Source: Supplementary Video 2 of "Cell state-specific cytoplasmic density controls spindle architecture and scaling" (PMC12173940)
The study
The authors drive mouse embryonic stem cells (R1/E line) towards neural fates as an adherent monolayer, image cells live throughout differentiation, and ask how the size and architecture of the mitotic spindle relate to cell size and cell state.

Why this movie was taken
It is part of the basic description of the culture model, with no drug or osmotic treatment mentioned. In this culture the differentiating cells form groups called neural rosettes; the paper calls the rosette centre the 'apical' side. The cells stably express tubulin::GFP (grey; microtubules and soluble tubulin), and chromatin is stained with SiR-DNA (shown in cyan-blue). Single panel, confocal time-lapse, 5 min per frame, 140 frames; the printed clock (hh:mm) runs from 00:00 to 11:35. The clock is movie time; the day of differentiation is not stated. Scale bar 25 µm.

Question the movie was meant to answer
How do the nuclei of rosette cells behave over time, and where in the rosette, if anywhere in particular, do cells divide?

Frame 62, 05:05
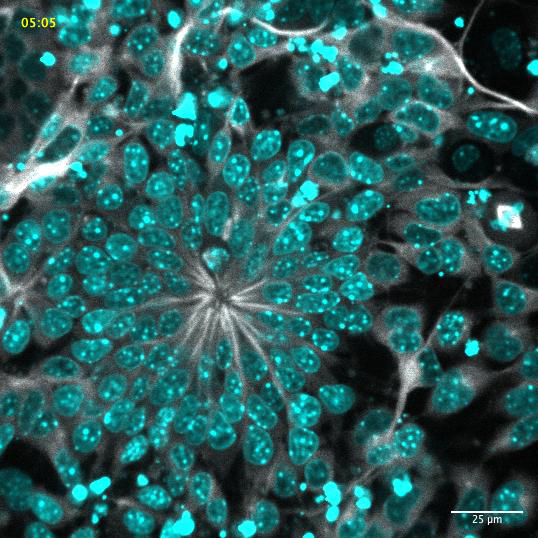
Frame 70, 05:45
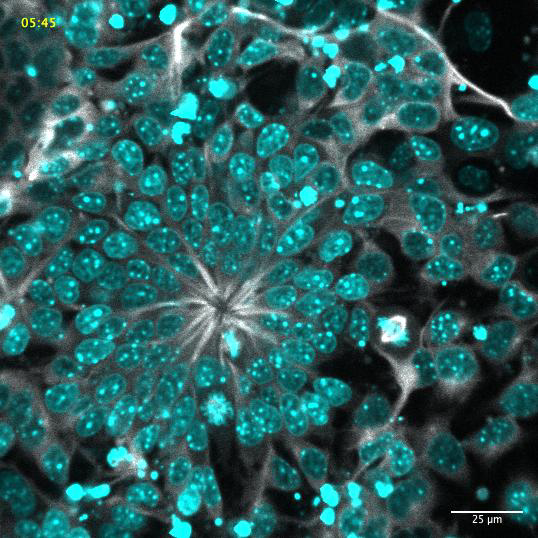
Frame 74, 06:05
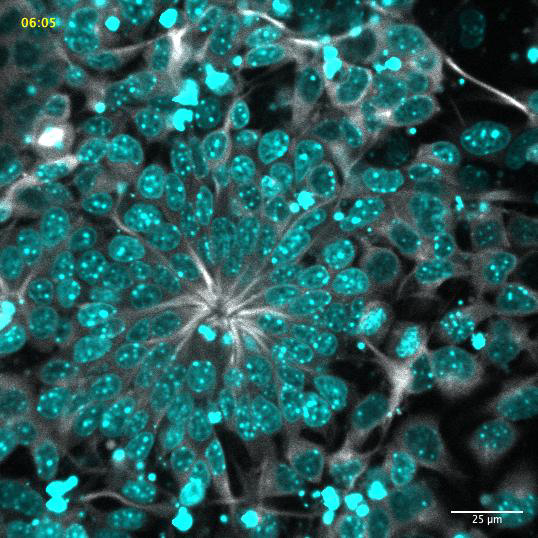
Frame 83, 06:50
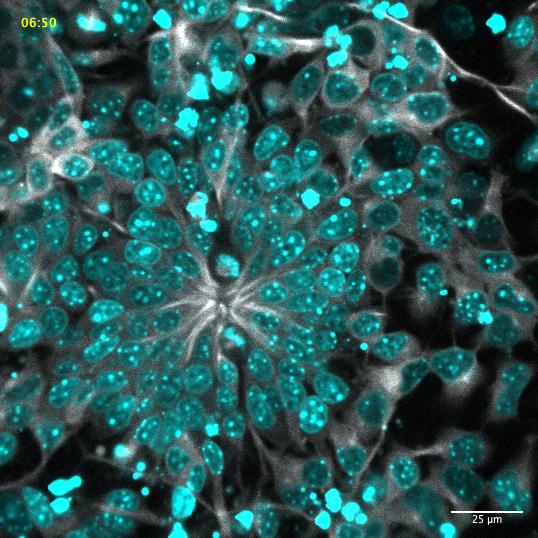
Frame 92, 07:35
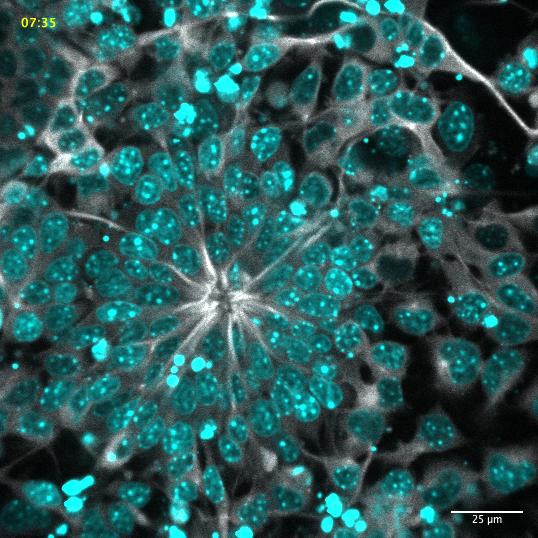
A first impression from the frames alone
Chromosomes already condensed about 37 µm out run to the rim and divide within 20 min. At 05:45 the chromatin is loose, radially splayed and mixed with faint tubulin, so the nuclear envelope may already be open. It covers about 15 µm in the next 5 min, reaches about 10 µm at 06:00 and gives two sister sets along the rim at 06:05. Known: interkinetic migration normally moves a G2 nucleus, with motors acting on an intact envelope. Inference: if the envelope was open, whole-cell rounding toward the apical attachment or spindle transport must move the chromosomes, which is a different mechanism. Other nuclei condensed at 16-22 µm out, so early condensation may be common and this cell extreme.

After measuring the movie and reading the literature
Chromosomes released far out, then carried inward
In a ring-shaped group of nerve precursor cells, one of ten cells followed into division apparently lost its nuclear barrier about 36 µm from the centre, then moved its chromosomes and forming spindle inward within minutes and divided beside the centre as usual.

What cannot be tested comes first: there is no envelope, membrane or myosin marker, no drug, and one displayed plane at 5-min steps. Envelope state is read from tubulin entering the chromatin zone, and the force is inferred.

Neural progenitors in a rosette keep one end at the centre while nuclei shuttle outward and return to divide. The usual account is that an intact G2 nucleus is transported to the apex and opens there. In 1 of 10 mitotic entries followed, this order fails. At 05:40 a large prophase nucleus about 40 µm out excludes tubulin. Five minutes later its chromatin is a loose ball 36 µm out containing tubulin (15 rises to 66). It is then 24, 16 and 13 µm out, with spindle-like tubulin by 24 µm, and two sister masses lie at the rim at 06:05. Drift is negligible. The 66 alone overlaps the upper tail of interphase nuclei; the within-cell jump and the pattern carry the case. A neighbouring metaphase cell is seen separately in the two key frames; a later swap is unlikely, not excluded.

Most cells do not do this: 8 of 10 are first seen open at 12-19 µm, some practically at the rim, after shifts of 1-5 µm. One went from closed at 30 µm to open at 14 µm in one step and cannot be assigned.

What moves it? Behind this cell is a gap almost free of tubulin (8-10 against a rosette median of 73). A similarly dark gap accompanies 7 of 10 cells and is missing in 3; boxes were chosen by eye. This favours the whole body retracting to its apical tether. Pole position does not settle it: bright tubulin is apical in 6 of 10 cells and basal in 4, and in this cell it leads in all three frames, so pulling by the spindle poles remains open. The reader offered rounding or spindle transport; rounding is moderately favoured, and neither is shown.

The source paper uses the movie only for interkinetic migration and calls mitoses exclusively central; Fig. 1, Extended Data Fig. 1, the Supplementary Information text and the peer review file do not treat onset. The kind of event is known. In intestinal organoids, rounding at mitotic entry moves cells apically, needing actin and not microtubules (PMC6023609). In chick neural tube mitosis starts slightly before the apex and the last step needs actin (Spear and Erickson, unreadable here, via PMC10609122). What remains is the depth in a single mouse rosette cell. An envelope reporter plus membrane label in 3D at under a minute, with dynein and ROCK blocked separately, would settle it.

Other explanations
1) Spindle pulled apically by dynein/astral microtubules. For: M2's poles lead in all 3 frames measured. Against: a dark basal gap, as if the body left; basal tubulin in 4 of 10 others. About 0.25, may act with rounding.
2) Identity swap: the mass dividing at frame 74 is M1. For: M1 is about 10 µm away and leaves its place at frame 72. Against: a bundle separates them, a faint right-hand mass fits M1, ring form at 72-73 fits recent prometaphase. About 0.1; it would leave the 36 to 24 µm step intact.
3) G2-type transport of an intact or merely leaky nucleus with condensed chromatin. For: no envelope marker; red level overlaps the interphase tail. Against: within-cell jump and half-moon spindle tubulin at 24 µm. About 0.07.
4) Projection/focus: one displayed plane, depth not stated; may change the distance but does not by itself explain a 20 µm inward move with a gap. About 0.05.
5) Stress (SiR-DNA, light, many dead cells) may make this cell extreme; not testable, compatible with the above.

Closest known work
NEAREST OPENED: PMC6023609 (passages; mouse intestinal organoids): apical displacement begins with mitotic entry, is described as distinct from interkinetic migration, accompanies rounding, is disrupted by Latrunculin A and not by nocodazole. Same class of movement, with drugs; different tissue. PMC10609122 (passages) describes Spear & Erickson 2012 in chick neural tube: centrosome leaves the apex to meet the nucleus; mitosis 'is initiated slightly earlier at the proximity of the apical pole'; with cytochalasin B envelope breakdown began but rounding failed, with ectopic mitoses near the apex. PMC3935435 (Spear & Erickson itself) tried, not in the open collection; the authors' review PMC3357188 likewise.
LEFT AS NEW: only the depth, 36 µm in one mouse rosette cell, against 'proximity of the apical pole'.
Also opened in passages: PMC5702049 (organoids, prophase coincides with apical movement, 60 µm/h), PMC4608579 (human rosettes, 5-min imaging, motions up to 120 µm/h, mitoses less central under blebbistatin/cytochalasin; no envelope state), PMC2791877 (actomyosin-driven premitotic movement, zebrafish retina); PMC11659106, PMC7342018, PMC10570144, PMC4309187: no matching measurement in the passages read.

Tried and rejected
Drift or splices as cause: rejected. Chromatin-to-ring ratio as sole envelope test: rejected, bright apical bundles push it below 1 near the rim. Automatic placement at frame 69 fell between two nuclei (29.2 µm); replaced by hand (about 40 µm). 'Trailing poles argue against pulling' as an argument about M2: withdrawn after a check. 'Dark gap behind every dividing cell': not supported, 7 of 10. Earlier single-point gap readings (17 at frames 71 and 73, but 27-47 at other hand-placed points) replaced by the frame-matched comparison. 'Opening off the rim is the rule': narrowed, since the nearest of the 8 others are essentially at the rim. Video 1 as control: no chromatin visible. Mitoses in frames 91-140 seen but not measured.

